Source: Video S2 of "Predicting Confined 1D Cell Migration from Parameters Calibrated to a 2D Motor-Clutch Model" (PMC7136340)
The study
The authors place human U251 glioma cells in microfluidic devices with narrow PDMS channels bonded to glass (12 µm wide, 5 µm high), track their nuclei, and compare their movement with a computer simulation of cell migration. They also treat cells with drugs against adhesion, myosin II activation or the cytoskeleton.

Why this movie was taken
It belongs to the test of latrunculin A (LatA), an inhibitor of actin polymerization. Three panels are stacked: DMSO vehicle control (top), 50 nM LatA (middle), 500 nM LatA (bottom). The channel axis runs horizontally. Green is eGFP-β-actin, transiently transfected, so not every cell need be green; blue is the live nuclear dye NucBlue. Widefield fluorescence at 20×, one image every 5 min; the printed clock runs from 0 to 295 min. Phase contrast was also acquired but does not appear obvious in these frames. Scale bar 50 µm.

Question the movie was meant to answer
Does inhibiting actin polymerization, at either dose, affect the movement of glioma cells confined in channels, and if so how?

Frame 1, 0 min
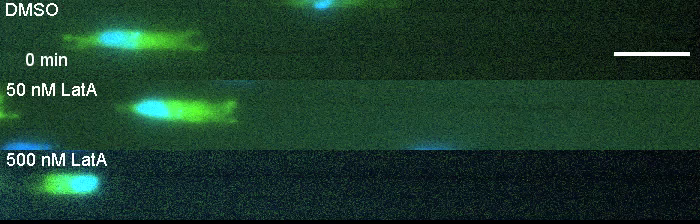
Each glioma cell here is squeezed into a channel that leaves it essentially one axis along which to move. In the motor-clutch picture, actin assembles at the cell's ends and pushes the membrane outward, myosin II pulls the filaments back, and adhesion "clutches" grip the wall and turn that pull into traction. Protrusions at opposite ends compete, and the cell advances when one end wins and the other lets go. LatA binds actin monomers and keeps them out of filaments, so it tests how much assembly this cycle needs.

At the start, the control cell is polarized and stretched to about 95 µm, with a thin tail on one side of the nucleus and a longer, forked protrusion on the other. The 50 nM cell is similar at about 75 µm: its nucleus sits toward the short, tapered end, and its broad, actin-rich front splits into two prongs, probably following the channel's side walls. A low dose therefore still permits protrusion. The 500 nM cell is a blunt plug of about 40 µm, its nucleus against one end and no extended process, as expected if LatA is already acting, though one cell cannot prove it. eGFP-actin reports monomer plus filament, and expression varies, so brightness alone does not measure assembly. Movement cannot yet be judged.

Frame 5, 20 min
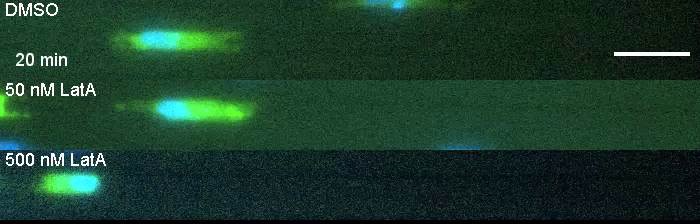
The control cell is running the full cycle of front assembly and rear release. Its nucleus advances about 26 µm in 20 min (1.3 µm/min), its front covers a similar distance, and its tail comes in slightly farther, so the body moves without being stretched. A neighbouring control nucleus covers about 44 µm.

At 50 nM, the cell still builds actin protrusions but gains less ground: its nucleus moves about 13 µm. Its forked front extends roughly 20 µm by 15 min, with an actin-rich spot forming near the prongs, then about half of that gain collapses by 20 min into a blunt, bright tip. A thin rear process lengthens backward meanwhile. Probably the front clutches failed under myosin pull, letting the rear compete. Front collapse also occurs in untreated cells, so this is not yet a drug effect, and a neighbouring nucleus at this dose moves about 19 µm.

The 500 nM cell neither moves nor changes shape, which fits too little assembly to push an end outward, although its viability is untested.

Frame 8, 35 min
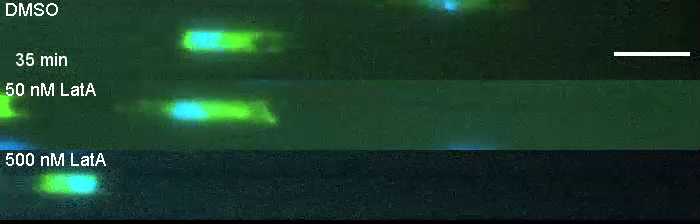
The control cell has resolved the contest between its ends: its rear lets go and the body is drawn forward. The thin tail shortens by about 45 µm in 15 min, while the front gains about 28 µm and the nucleus about 31 µm (2 µm/min, roughly 1.5 times its earlier speed). The cell therefore contracts by 15–20 µm, to about 70 µm, ending with a blunt, actin-rich rear close behind the nucleus. Probably rear clutches fail under myosin pull while front clutches hold. Most front growth comes in the last 5 min, after much of the retraction, perhaps because lower tension or recycled actin favours assembly.

At 50 nM, the cell still assembles protrusions but converts them poorly into travel. A thin prong extends along one side wall by 25 min, collapses by 30 min, and another forms along the opposite wall by 35 min. The nucleus advances only about 9 µm, and a faint rear process is still present, possibly resisting forward pull.

The 500 nM cell remains stalled, without protrusions at either end.

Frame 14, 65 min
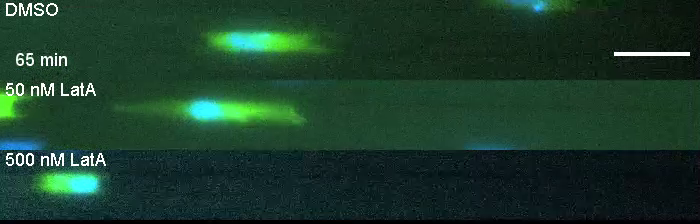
The control cell keeps moving, but its travel is paced by how its rear releases. In the first 5 min the rear comes in about 11–13 µm and the nucleus jumps about 13 µm, its fastest step so far. Faint processes then appear behind the cell, the rear nearly stalls, and the nucleus slows to roughly 0.6 µm/min, almost stopping between 45 and 55 min, while the front keeps extending. Probably rear clutches have re-engaged, rebuilding tension. The neighbouring control nucleus covers nearly 60 µm in these 30 min.

The 50 nM cell stretches more than it travels: its front gains nearly 20 µm and its nucleus about 12 µm, while the tail tip stays put, supporting the earlier idea that an unreleased rear resists advance. Actin concentrates near one wall, then the other, then across the leading edge, so assembly sites still form but shift within 5–10 min. Two neighbouring nuclei at this dose each move about 16 µm, less than either control nucleus, which suggests partial slowing, though the sample is tiny.

The 500 nM cell remains a stationary plug.

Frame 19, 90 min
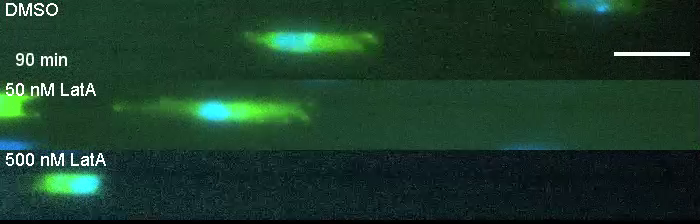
The control cell advances by repeated build-up and release. Its two-pronged front extends first while the rear holds, and the nucleus creeps at about 0.7 µm/min between 70 and 80 min. The rear then yields, most strongly in the last 5 min, when it comes in about 13–17 µm and the nucleus moves about 10 µm. This supports rear clutches as the brake. Overall the nucleus travels about 30 µm.

At 50 nM, the cell keeps assembling actin without lasting gain. An actin-rich cupped edge with prongs along both walls forms by 70 min, collapses, becomes diffuse by 80 min, then regrows, netting only a few micrometres. The nucleus moves about 6 µm. The tail tip stays put and gains a small actin-rich spot, perhaps an adhesion site. Yet two neighbouring nuclei at this dose move about 18 and 25 µm, and the faster one covers about 15 µm of that between 80 and 90 min. Low-dose cells can therefore still take fast steps, and the tracked cell's near-arrest is not shared by all of them.

The 500 nM cell remains stalled.

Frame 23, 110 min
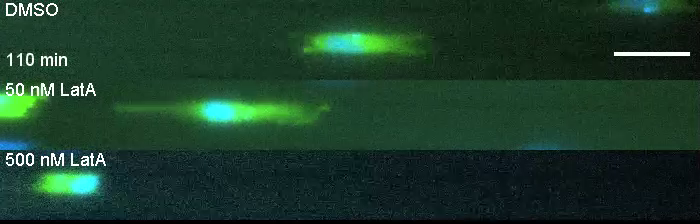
The control cell completes the rear release that had begun by 90 min. In the first 5 min its rear snaps in about 30 µm and the nucleus jumps about 17 µm, while the front gains only about 8 µm, so the body shortens by more than 20 µm. The blunt rear is briefly rich in actin, probably cortex gathered by myosin contraction. The nucleus then slows to about 1 µm/min as the front regrows along the walls, and by 110 min a thin process again trails along one wall, so tension is probably rebuilding.

At 50 nM, the cell shows the same build-up without the release. An actin-rich prong on one wall is joined by a second at 105 min, then only the newer one persists and lengthens, extending the front about 13 µm. The nucleus moves only about 3 µm, probably because the tail tip still holds, and the tail is drawn into a thin strand. Its two neighbours' nuclei move about 10 µm each, so the one that had stepped fast has slowed. A third low-dose cell, partly inside the imaged region, has extended its front by roughly 20 µm since the start.

The 500 nM cell remains stalled.

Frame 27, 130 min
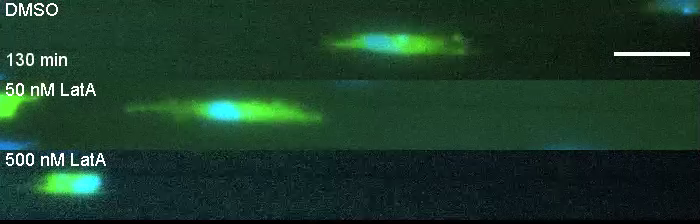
The control cell moves on fairly steadily because its front keeps growing while its rear yields enough to let the nucleus through. The nucleus covers about 26 µm (1.3 µm/min) without the earlier creep-and-jump pattern. The two-pronged front gains about 30 µm. The rear follows mainly between 115 and 125 min, then nearly holds and narrows to a strand. The cell lengthens, so rear tension is probably rebuilding.

At 50 nM, the tail of the tracked cell finally slips in about 7 µm, mostly by 120 min, but the front does not hold its ground. Two actin-rich prongs form by 115 min and collapse by 120 min, losing about 10 µm, before one regrows slightly. The nucleus gains only about 3 µm. This refines my emphasis on the anchored tail: unstable front assembly or grip also limits this cell. Two neighbouring low-dose nuclei move about 12 and 16 µm, so slowing at this dose is not uniform, but the partly visible low-dose cell now loses some of its earlier front advance.

The 500 nM cell remains stalled.

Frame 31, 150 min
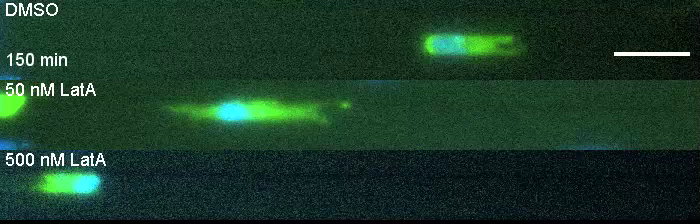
The control cell goes through another load-and-fail cycle, the clearest so far. In the first 10 min its front advances about 15 µm while the rear barely follows, thinning into a faint strand and stretching the cell to over 100 µm. The rear then gives way, coming in about 55 µm in 10 min. The nucleus accelerates to about 3 µm/min, for a total of about 42 µm. The cell shortens to about 75 µm, capped by an actin-rich rear close behind the nucleus, probably cortex gathered by myosin. The front gains more than 20 µm during the release, so its grip holds.

At 50 nM, the tail finally lets go by about 25 µm, yet the nucleus advances only about 6 µm. Tail anchorage is therefore probably not the only brake here; front traction is probably weak too. A thin, actin-tipped prong extends in the last 5 min, as the nucleus makes most of its small advance. Two neighbouring low-dose nuclei move about 14–15 µm.

The 500 nM cell remains stalled.

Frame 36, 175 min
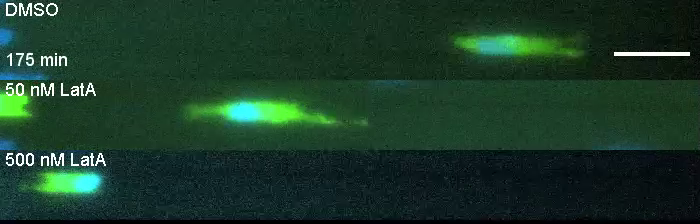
The control cell finishes its release, then the rear starts competing again. In the first 10 min the rear follows by about 16 µm and the nucleus advances about 24 µm, moving away from the actin-rich rear. A faint process then reaches backward along one wall and the nucleus nearly stalls for about 10 min, advancing again by about 5 µm as the process disappears. New rear clutches probably engaged briefly and opposed the front. The pronged front never loses ground, gaining about 40 µm and stretching the cell from about 74 to 90 µm.

At 50 nM, the front keeps relocating. Its prong on one wall is replaced by one on the opposite wall by 155 min; this retracts by 165 min, then regrows about 19 µm into a thin, actin-tipped strand. The tail slips in about 13 µm early, then holds, and the nucleus creeps only about 8 µm. Assembly clearly continues, but thin prongs probably transmit little traction.

The 500 nM cell does not move, but a faint wisp appears at its non-nuclear end from about 160 min. It may be slight residual assembly or a passive strand of membrane, and it displaces nothing.

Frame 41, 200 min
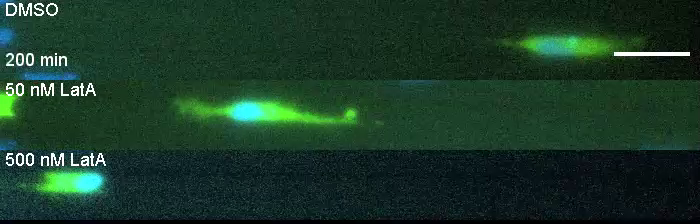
The control cell keeps a stable polarity even though its rear competes again. A thin process reaches backward by 180 min and stays through 190 min while the nucleus advances at about 1.3 µm/min. The nucleus then speeds up to about 2 µm/min before the thinning process comes in sharply, about 20 µm in the last 5 min. Probably its clutches were already failing. The front gains about 40 µm, matching the nucleus, so traction becomes travel.

At 50 nM, the cell now pushes at both ends and goes almost nowhere: its nucleus moves only about 2 µm. The front strand thickens and lengthens slightly, then retracts about 12 µm after 195 min into a bulbous, actin-rich tip, leaving a speck ahead, perhaps a still-attached remnant. Meanwhile the rear broadens and regrows about 10 µm after 185 min. The tail is therefore an active competitor, not only a passive anchor. Two neighbouring low-dose nuclei still move, by about 15 and 28 µm, while the partly visible low-dose cell falls back again after 180 min.

The 500 nM cell remains stalled, its wisp unchanged.

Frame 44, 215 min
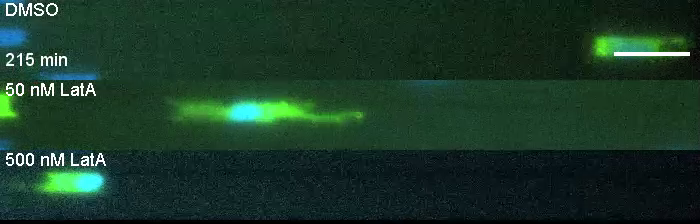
The control cell cashes in its stored tension in its fastest sustained advance so far. Its rear comes in about 28 µm, then 23 µm, then only 8 µm over successive 5-min steps, while the nucleus travels about 50 µm in total (over 3 µm/min). The front gains nearly 30 µm and never slips, so the cell shortens from about 93 to 61 µm. An actin-rich cap spans the blunt rear, fitting the earlier idea of cortex gathered by myosin. Front clutches probably hold while rear clutches fail.

At 50 nM, the cell's ends are deadlocked. Its nucleus does not measurably move, while both the thin front strand and the broadened rear lengthen by only about 4 µm. A second lobe appears on the opposite wall at 205 min, is lost by 210 min and re-forms by 215 min. Actin still assembles, but neither end wins.

The 500 nM cell remains stalled; a faint wisp at its non-nuclear end does not grow.

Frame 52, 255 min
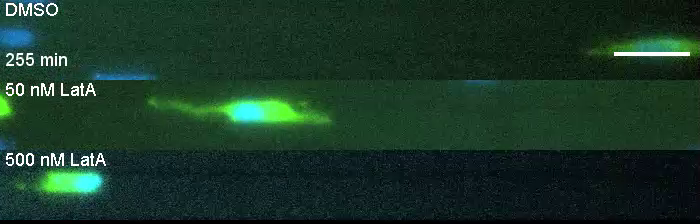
The control cell pauses after its fast run and then re-establishes front-rear tension. The prong ahead of it collapses by 220 min, the actin-rich rear cap disperses by 230 min, and the nucleus gains only about 6 µm by 240 min. The front then regrows past the imaged region, so its gain can no longer be measured. The nucleus jumps about 8 µm in the last 5 min as the rear thins, probably because renewed front traction is overcoming rear clutches. A neighbouring nucleus keeps advancing, about 34 µm, but another control nucleus, which has only just entered the imaged region, gains about 5 µm and stops, so untreated cells can also stall.

At 50 nM, the deadlock tips away from the front without turning into travel. Prongs extend briefly at 235 min, then collapse, leaving the front about 20 µm shorter. The rear regrows about 20 µm after 230 min into a thin strand, yet the nucleus only creeps forward and back by a few micrometres. This supports weak traction at both ends. A low-dose neighbour still covers about 32 µm.

The 500 nM cell stays put; its faint wisp becomes a short taper by 230 min, then a separate speck just beyond the cell end by 240–255 min, so limited edge activity may persist without producing movement.

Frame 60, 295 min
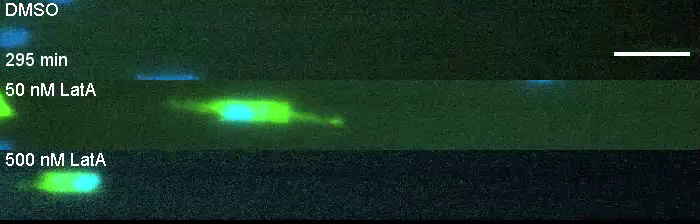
The control cell migrates out of the imaged region with its front-rear cycle apparently still working. The trailing edge of its nucleus advances about 33 µm between 255 and 280 min, fastest just before 275 min. A faint strand stays behind at about the same place from 270 to 285 min and is gone by 295 min, so the rear clutches were probably loaded once more. A neighbouring control nucleus covers about 34 µm, whereas the one near the edge of the region slips back a few micrometres.

At 50 nM, the rear briefly wins: while its strand stays anchored, the nucleus moves backward about 7 µm by 280 min. The front tip repeatedly extends and retracts by about 8–18 µm, and the rear strand shortens by roughly 15 µm in the last 10 min. Actin assembly persists without stable polarity. Yet a neighbouring low-dose nucleus travels about 40 µm, so this dose does not uniformly arrest movement.

The 500 nM cell remains a stationary plug, its wisp fainter. Overall, these cells suggest arrest at high dose and variable impairment at low dose, but too few are visible to establish the average effect.

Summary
In these confined glioma cells, actin assembles at the ends, myosin probably pulls it back, and wall adhesions convert that pull into traction, so the cell advances when one end grips and the other releases. The tracked DMSO cell repeats this cycle with a fairly regular beat. Its front extends against a holding rear, which then gives way, and its nucleus is fastest near 40, 95, 155 and 210 min, so each cycle lasts about 55–60 min. The nucleus travels about 288 µm by 200 min (1.4 µm/min) without reversing polarity, and the cell later leaves the imaged region. The tracked 50 nM cell moves about 35 µm in the first 65 min, then slows to a net 60 µm or so by 200 min. It keeps building prongs that collapse or switch walls, releases its tail without gaining much (130–150 min), regrows a rear (185–200 min) and drifts backward after 245 min. The 500 nM cell stays a plug of about 40 µm, within a few micrometres of its starting place.

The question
The movie answers it partly. The frames at 0, 65, 130, 200 and 295 min show that the 500 nM cell neither extends a lasting protrusion nor moves, as expected if traction needs new actin filaments. Water permeation can also drive confined cells (PMC9160717), but this cell does not move by that route either. With one cell, and no viability or washout test, a poor starting condition is not excluded. At 50 nM, the tracked cell still protrudes but travels much less than the tracked control (compare 0 and 200 min). However, the cells within each panel differ widely. Two low-dose neighbours keep moving at about 0.7–0.8 µm/min, while a partly visible one advances to about 110 min and then loses that gain. Among control neighbours, one moves at about 1.8 µm/min (0–125 min), one at about 0.9 µm/min (200–295 min), and one that enters late nearly stalls. Slowing at the low dose is therefore suggested but not established, and needs nuclear tracks from many cells.

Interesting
First, the 50 nM cell's prongs hug one wall and then the other (155–175 min) and its front tip repeatedly falls back by 10 µm or more, whereas the control's front rarely loses ground. The wall edges may compete for limited actin monomer. I am confident of the switching and unsure of the cause. LifeAct imaging across a dose series, in wider and narrower channels, would test this.

Second, the control's blunt rear is actin-rich toward the end of its fast releases (clearly at 150–160 and 205–220 min, weakly at 95 min). Myosin may gather cortex there and help break adhesions, or shortening may simply concentrate actin. The cap peaks with or just after the fastest movement. I am fairly confident of the timing. Imaging myosin light chain and paxillin with a volume marker, with and without blebbistatin, would separate these and show whether they set the roughly hourly cycle.

Third, the 500 nM cell shows a faint wisp at its non-nuclear end from about 160 min, which tapers, becomes a separate speck by 240–255 min and then fades. This could be residual assembly or a passive membrane remnant. My confidence in its meaning is low, because the signal is weak. A membrane dye, faster imaging and drug washout would show whether that end can still protrude.

